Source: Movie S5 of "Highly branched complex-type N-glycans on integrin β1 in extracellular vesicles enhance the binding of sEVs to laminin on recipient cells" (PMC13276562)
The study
The authors alter the glycans on sEVs from B16 mouse melanoma cells, by enzymes, gene knockout or integrin β1 mutation, and image how the sEVs interact with laminin on glass and on living recipient cells.

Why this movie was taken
It shows the N269Q case. The sEVs come from integrin β1-knockout B16 cells expressing human integrin β1 that lacks the N-glycan site at N269. The recipient is a living mouse embryonic fibroblast (iMEF), after 30 min with the sEVs. Green: single sEV particles, TMR-labelled through a Halo-tagged tetraspanin (CD81 in the main text, CD63 in the supplementary legend). Magenta: antibody-labelled laminin, a dSTORM super-resolution movie. One merged panel of the upper cell surface follows a title card; the white arrow was added by the authors. Recorded at 33 frames/s, played at 5; each laminin frame pools 1002 raw frames taken at 200 frames/s. Clock in seconds; scale bar 2 µm.

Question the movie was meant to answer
Where are sEVs carrying this mutant relative to laminin on the cell, and how do they move over time?

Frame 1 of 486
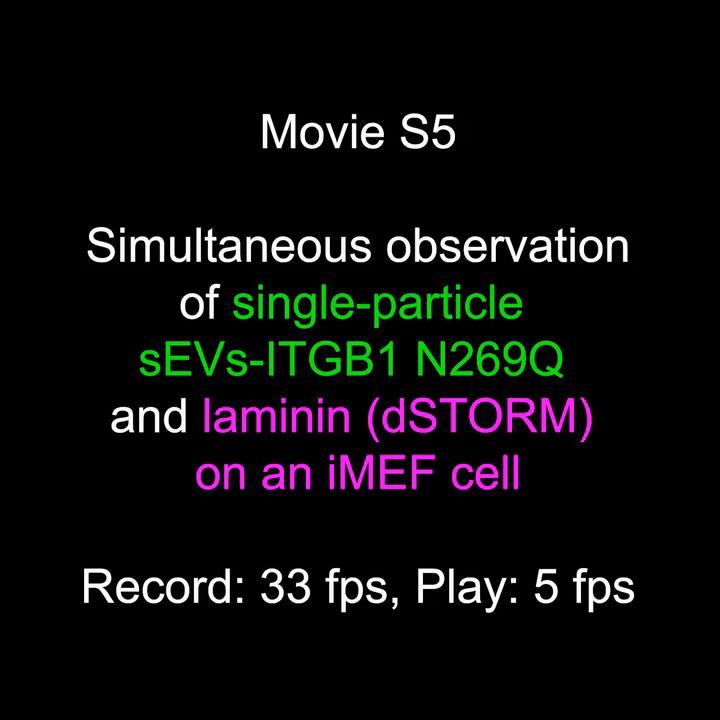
Small extracellular vesicles (sEVs) from melanoma cells carry integrin β1, which pairs with an α subunit to form a receptor; several such pairs bind laminin. Laminin is a heterotrimeric matrix protein that cells hold at their surface through integrins, dystroglycan and glycolipids. Here it sits on a living fibroblast, so a vesicle could dock on that matrix rather than directly on the plasma membrane. N269 lies in the β1 I-like domain, part of the ligand-binding head, and changing it to glutamine removes one N-glycan without removing the protein. Losing that glycan could alter head conformation, α-subunit pairing or access to laminin, and so strengthen or weaken docking; the movie alone will not separate these.

Halo-tetraspanin-TMR reports each vesicle's position about every 30 ms, while each laminin image pools about 5 s, so faster laminin rearrangements will be blurred. A vesicle anchored to laminin should stay confined beside it and follow any slow matrix movement; one held weakly, or by mobile membrane receptors, should wander or leave.

At this point only the title card is shown, naming the N269Q vesicles, laminin and the iMEF. It shows no cell, so the vesicles' location and mobility after 30 min of contact remain unknown.

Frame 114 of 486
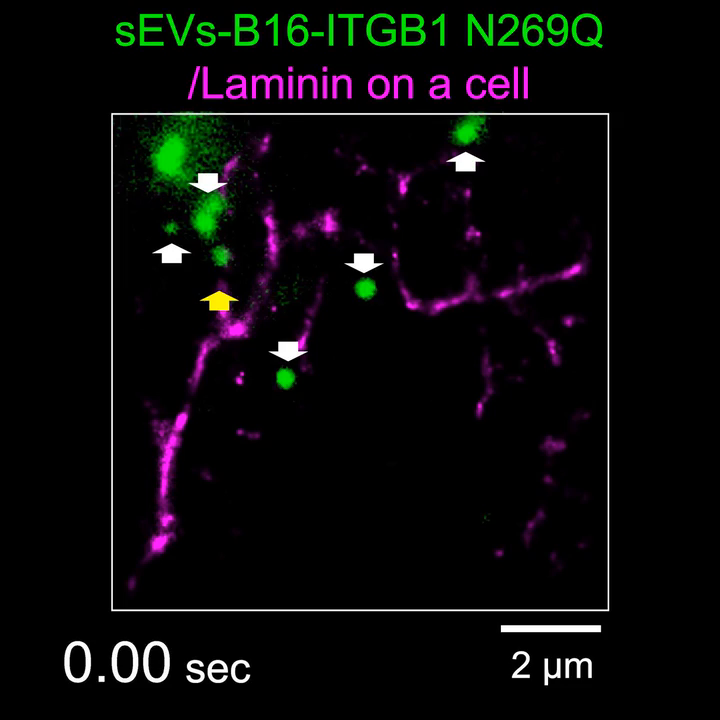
Most of the N269Q vesicles retained on the fibroblast after 30 min lie beside the laminin rather than on it. The cell carries laminin as branched, micrometre-long strands and scattered puncta, with wide bare areas between. Two compact, round vesicles sit in such gaps, roughly 0.45 and 0.85 µm from the nearest visible laminin. That is too far for direct integrin–laminin binding, unless sparse or unlabelled laminin lies beneath them. They may instead be held by other membrane receptors or proteoglycans.

The yellow-arrowed vesicle is the exception: it overlaps a faint laminin patch, so docking there is possible, through the mutant β1 or through α6β4 or the ganglioside GM1, which also carry vesicle binding to laminin (PMC12042775). The five other arrows are white. An earlier study with the same imaging scheme used yellow for vesicles within 100 nm of laminin's edge and white for vesicles alone (PMC12042775), and the placement here fits that code. The larger, elongated signals may be clustered vesicles, and the diffuse haze around one may come from another focal depth.

The clock reads 0.00 s, so this placement fits weakened laminin binding but says nothing yet about mobility, and without a wild-type comparison it cannot be assigned to the lost glycan.

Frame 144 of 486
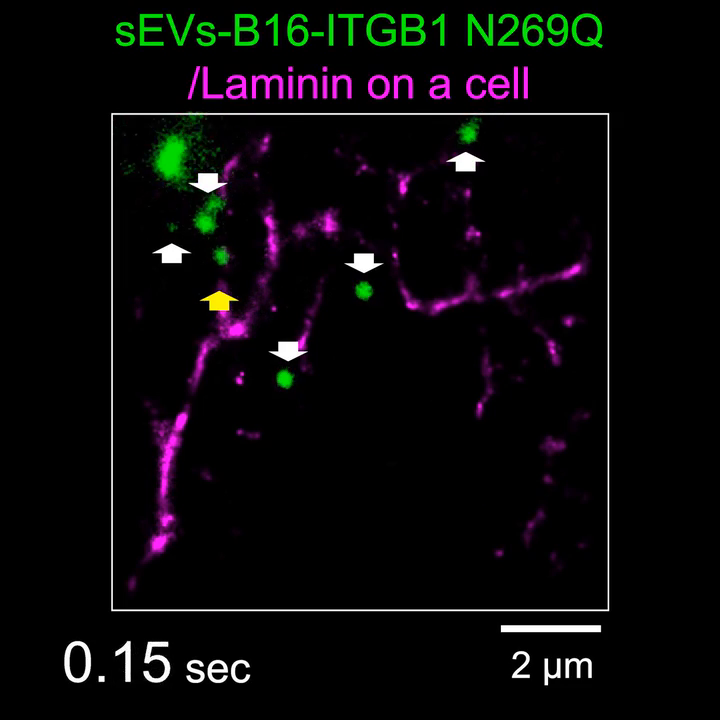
The cell holds its N269Q vesicles with different firmness, even over these 0.15 s. One vesicle in a laminin-free gap is nearly immobile, moving about 0.02 µm between images, and the yellow-arrowed vesicle on the faint laminin patch is just as still. The other gap vesicle steps about 0.1 µm aside by 0.09 s, while still bright, and comes partway back by 0.15 s. Its neighbours do not share the step, so it is the vesicle moving, not the cell. A free vesicle about 100 nm across would typically diffuse more than 1 µm in this time, so even this one is attached or trapped, but its holder probably gives way or slides in the membrane.

Several receptors or proteoglycans gripping one vesicle could keep the still one in place, as could unlabelled laminin or, after 30 min, an endocytic pit. Because it is immobile without visible laminin, confinement alone is not evidence of laminin anchoring.

Tetraspanin-TMR dims at every vesicle, and the faintest white-arrowed one nearly vanishes without moving. The shared loss points to photobleaching rather than release. Laminin looks unchanged, but its roughly 5 s pooling could not reveal movement this brief.

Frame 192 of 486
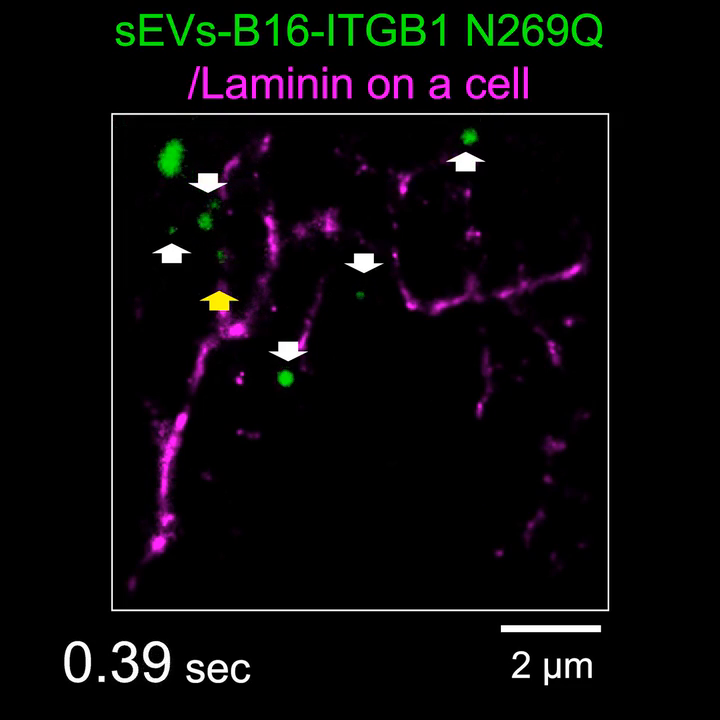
The two vesicles in laminin-free gaps now part ways: one stays firmly held, while the other drifts across the cell surface. The moving N269Q vesicle is still clearly visible at 0.24 s, when it has shifted nearly 0.2 µm from its place at 0.15 s, and it keeps shifting as it fades sharply by 0.27 s. Its displacement grows with time at roughly 0.05 µm²/s, a rough value from one short track. That is a speed expected of something carried by mobile membrane receptors or lipids, and far below free diffusion in the medium. If two unresolved vesicles were bleaching unequally, part of the shift could be apparent.

The other gap vesicle and the yellow-arrowed one stay within about 0.03 µm, so their anchors hold, and no vesicle moves onto the laminin.

Tetraspanin-TMR falls unequally: the yellow-arrowed vesicle and the upper member of the nearby pair lose most of their remaining signal where they sit, while the bright gap vesicle loses little. The faintest vesicle becomes slightly clearer, and the one near the upper edge dims and then recovers. Bleaching of a few TMR molecules could explain the lasting losses, while blinking or small movements in depth would better explain the recoveries.

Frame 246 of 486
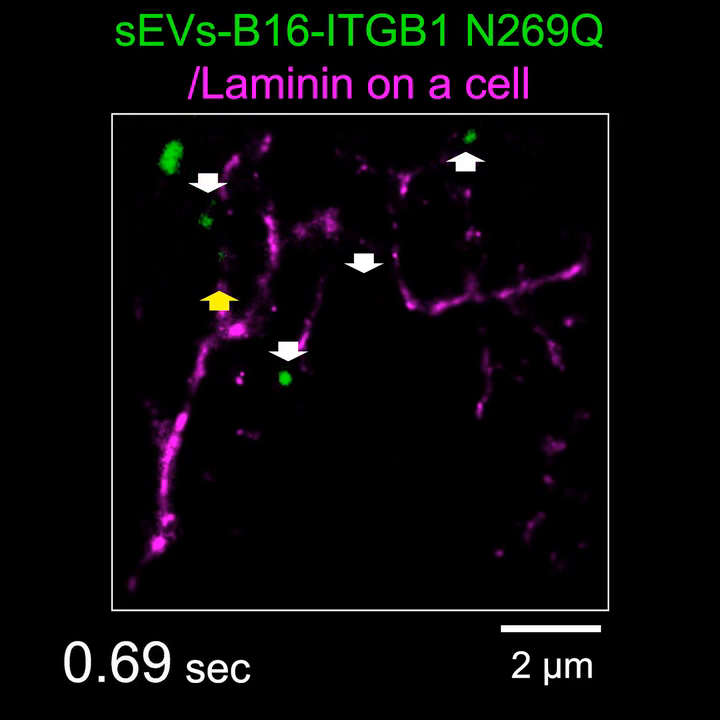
The bright N269Q vesicle in a laminin-free gap holds its place for another 0.30 s, so its tether is firm even without visible laminin beneath it. The other gap vesicle continues to roam: its faint tetraspanin-TMR signal brightens briefly at 0.63 s, by then about 0.3 µm from where it began at 0.00 s, and is undetectable at 0.69 s. Slow, unhindered sliding in the membrane at the rate seen earlier would carry it about that far, so no confining boundary needs to be assumed, though so few photons make the late positions uncertain. The faintest vesicle, left of the pair, is also lost by 0.63 s, having stayed in place. Bleaching of the last TMR molecules is the simplest cause of both losses, but the roaming vesicle could also have detached or left focus.

The nearby pair keeps dimming in place and its upper member is almost gone, while the upper-edge vesicle fades and then recovers at 0.69 s. The yellow-arrowed vesicle persists weakly over its faint laminin patch, still within a few hundredths of a micrometre of its first position, as expected if it is docked there. The bright gap vesicle is equally still off laminin, so stillness does not show stronger laminin binding.

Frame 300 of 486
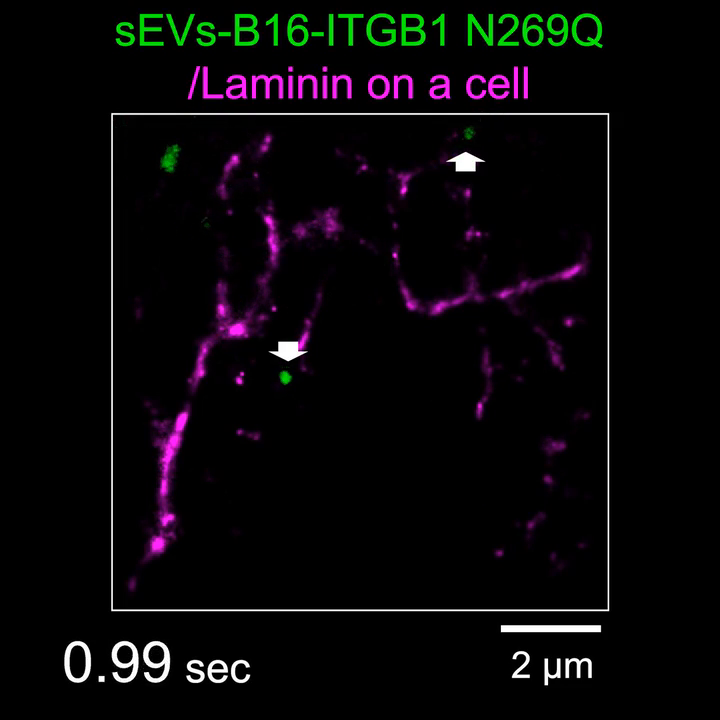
The bright N269Q vesicle in its laminin-free gap stays tethered, moving no more than a few hundredths of a micrometre between 0.69 and 0.99 s. Firm retention on this fibroblast therefore does not require visible laminin; other receptors, unlabelled laminin or an endocytic pit remain possible holders. Its tetraspanin-TMR has by now fallen to about a third of its first displayed value, so it is fading too, only more slowly than its neighbours.

The yellow-arrowed vesicle, the only one over laminin, is barely detectable at 0.78 s and gone by 0.81 s, without having left its patch. The remaining member of the nearby pair fades in place to a trace by 0.99 s. Neither leaves along a visible path, and the larger, probably clustered signal also becomes dimmer and patchier without clear movement. Loss of TMR molecules one by one explains all three, so the lost laminin contact cannot be read as unbinding, though detachment is not excluded. The upper-edge vesicle brightens until 0.81 s and then dims again, shifting under 0.1 µm, so blinking or small depth changes still add to the bleaching.

Laminin shows no clear change, as expected from its slow pooling.

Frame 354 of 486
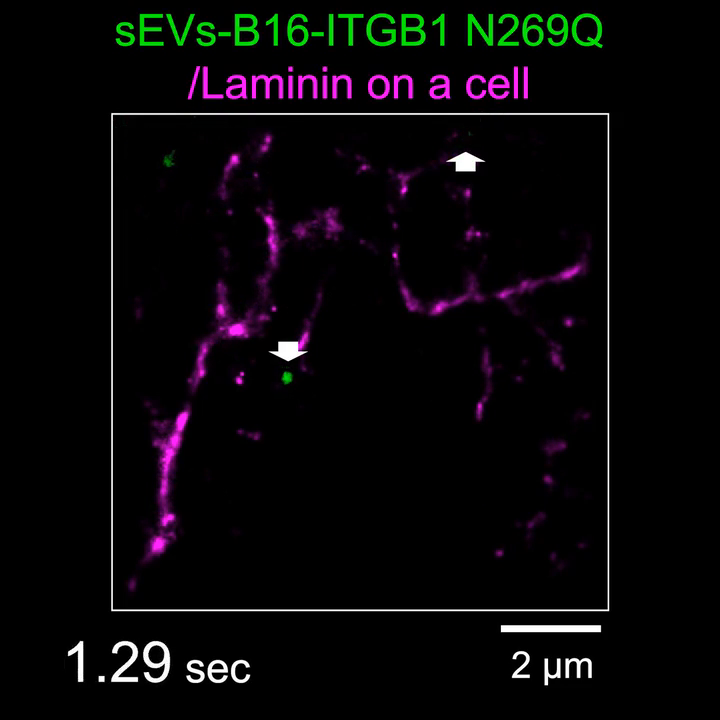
The fibroblast still holds the bright N269Q vesicle in its laminin-free gap, and the tether itself appears nearly immobile. Between 0.99 and 1.29 s the vesicle shifts only about 0.03 µm, within jitter, and stays roughly 0.45 µm from the nearest visible laminin. A single membrane receptor diffusing freely at a typical 0.1 µm²/s would carry it about 0.35 µm in this time, and even the slower roaming of the lost gap vesicle would have been obvious. More likely, several receptors hold it together, or its anchor is tied to the actin cortex, unlabelled matrix or an endocytic pit.

The other vesicles keep losing tetraspanin-TMR where they sit. The last of the nearby pair is gone by 1.02 s, the upper-edge vesicle sinks to a trace, and the probable cluster shrinks to a small remnant. No outward path is seen, so bleaching remains the simplest cause. The bright vesicle's own fading pauses and partly reverses until about 1.20 s, then drops by some 40% by 1.29 s, as a few blinking and bleaching molecules would do. Its survival may reflect more TMR rather than stronger binding, so it may not represent the others.

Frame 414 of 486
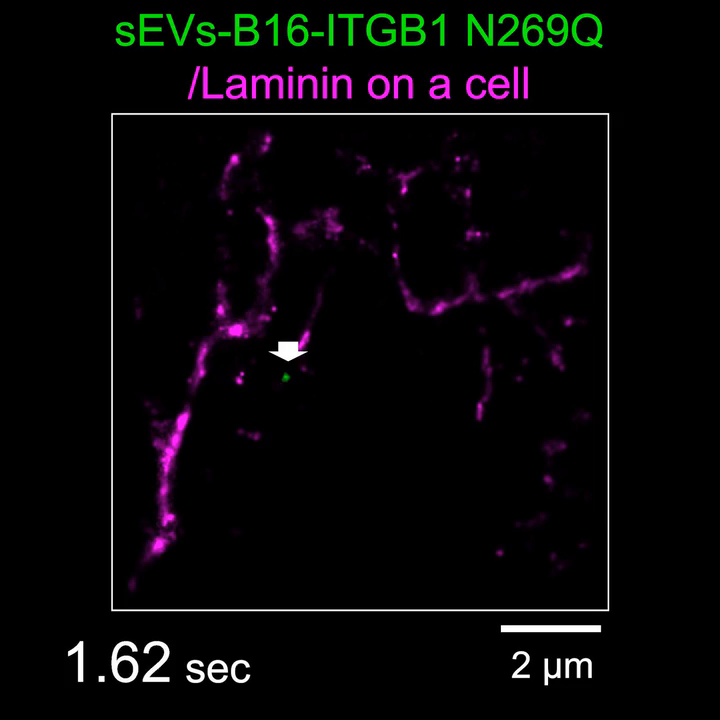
The fibroblast's last clearly visible N269Q vesicle keeps its hold in the laminin-free gap, shifting only about 0.03 µm between 1.29 and 1.62 s. Its tetraspanin-TMR fluctuates around 1.29–1.47 s, then falls to about a tenth of its value at 0.00 s, leaving a small spot in the same place. Release should have carried it away rather than thinning its signal in place, so TMR bleaching is the likelier cause, although a slow move in depth, as in endocytosis, could look similar.

The upper-edge vesicle is gone by 1.38 s, and the cluster remnant flickers faintly until about 1.47 s before vanishing, neither along a visible path. With the upper arrow removed, bright laminin puncta appear roughly 0.7 µm from where that vesicle sat, and a much fainter punctum lies about 0.3 µm from it, so it had laminin nearby but did not overlap it. Laminin's main strands stay put, and the remaining tether still has no visible laminin beneath it.

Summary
Integrin β1 on melanoma sEVs can bind laminin that a fibroblast carries on its surface; removing the N269 glycan could change that binding. After 30 min of contact, most of the N269Q vesicles seen here sit outside the visible laminin, and one overlaps a faint laminin patch. From 0.00 s, the cell already holds them, but not all alike. The brightest gap vesicle and the laminin-overlapping one stay within a few hundredths of a micrometre, whereas a second gap vesicle roams, shifting about 0.2 µm by 0.24 s while still clearly visible and about 0.3 µm by 0.63 s, before it is lost by 0.69 s. All vesicles lose tetraspanin-TMR from the start. The laminin-overlapping vesicle is gone by 0.81 s, one close pair by 1.02 s, the upper-edge vesicle by 1.38 s and a larger, probable cluster after about 1.47 s. The brightest gap vesicle is a faint remnant at 1.62 s and is still detectable in the same place at 2.01 s. No vesicle is seen leaving, and in the matching movie of vesicles with rescued β1 the signal falls along almost the same curve, so photobleaching is the simplest explanation for most losses. The main laminin strands stay put, although pooling over 5 s hides fast change.

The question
The movie answers partly. Location is fairly clear: the two compact gap vesicles lie about 0.45 and 0.85 µm from visible laminin, and the yellow-arrowed vesicle is the exception. Only one of about eight distinct N269Q signals lies within roughly 0.1 µm of laminin, no more than random placement would give. In the movie of rescued β1 it is about five of twelve, against roughly one expected by chance. The authors' arrows agree, if yellow means near laminin as in earlier work (PMC12042775): at 0.00 s one of six is yellow here, four of six for rescued β1 and four of five for intact vesicles, but none of four for vesicles from either glycosyltransferase knockout. Movement is clear only briefly: most vesicles are confined, one slides at roughly 0.05 µm²/s, and none is seen moving onto or along laminin. Fading prevents measurement of residence time or detachment. The placement fits weakened laminin binding when the N269 glycan is lost, but one cell and few vesicles per condition cannot establish it, or tell altered binding from altered β1 folding, pairing or amount.

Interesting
1. The bright gap vesicle is nearly immobile without visible laminin. It may be held by several receptors, proteoglycans, unlabelled matrix or an endocytic pit. Confinement is well supported; the holder is unknown. Heparinase, receptor blocking, or imaging clathrin, caveolin and fibronectin alongside the vesicles could separate these.

2. The second gap vesicle moves while the first does not, at a speed like that of slow membrane receptors. It may ride on one or a few mobile receptors or lipids, the other on many or on a cortex-linked anchor. The movement is well supported while the vesicle is bright, but it is a single short track. Brighter dyes, longer tracking and fixed vesicles as a localisation-error control would test it.

3. One N269Q vesicle does sit on laminin, and stays still there. It could be held by residual β1 binding, by α6β4 or GM1, which also bind vesicles to laminin (PMC12042775), or be there by chance. Knocking out β4 or adding GM1 glycan to the N269Q vesicles would show whether such contacts persist without β1.

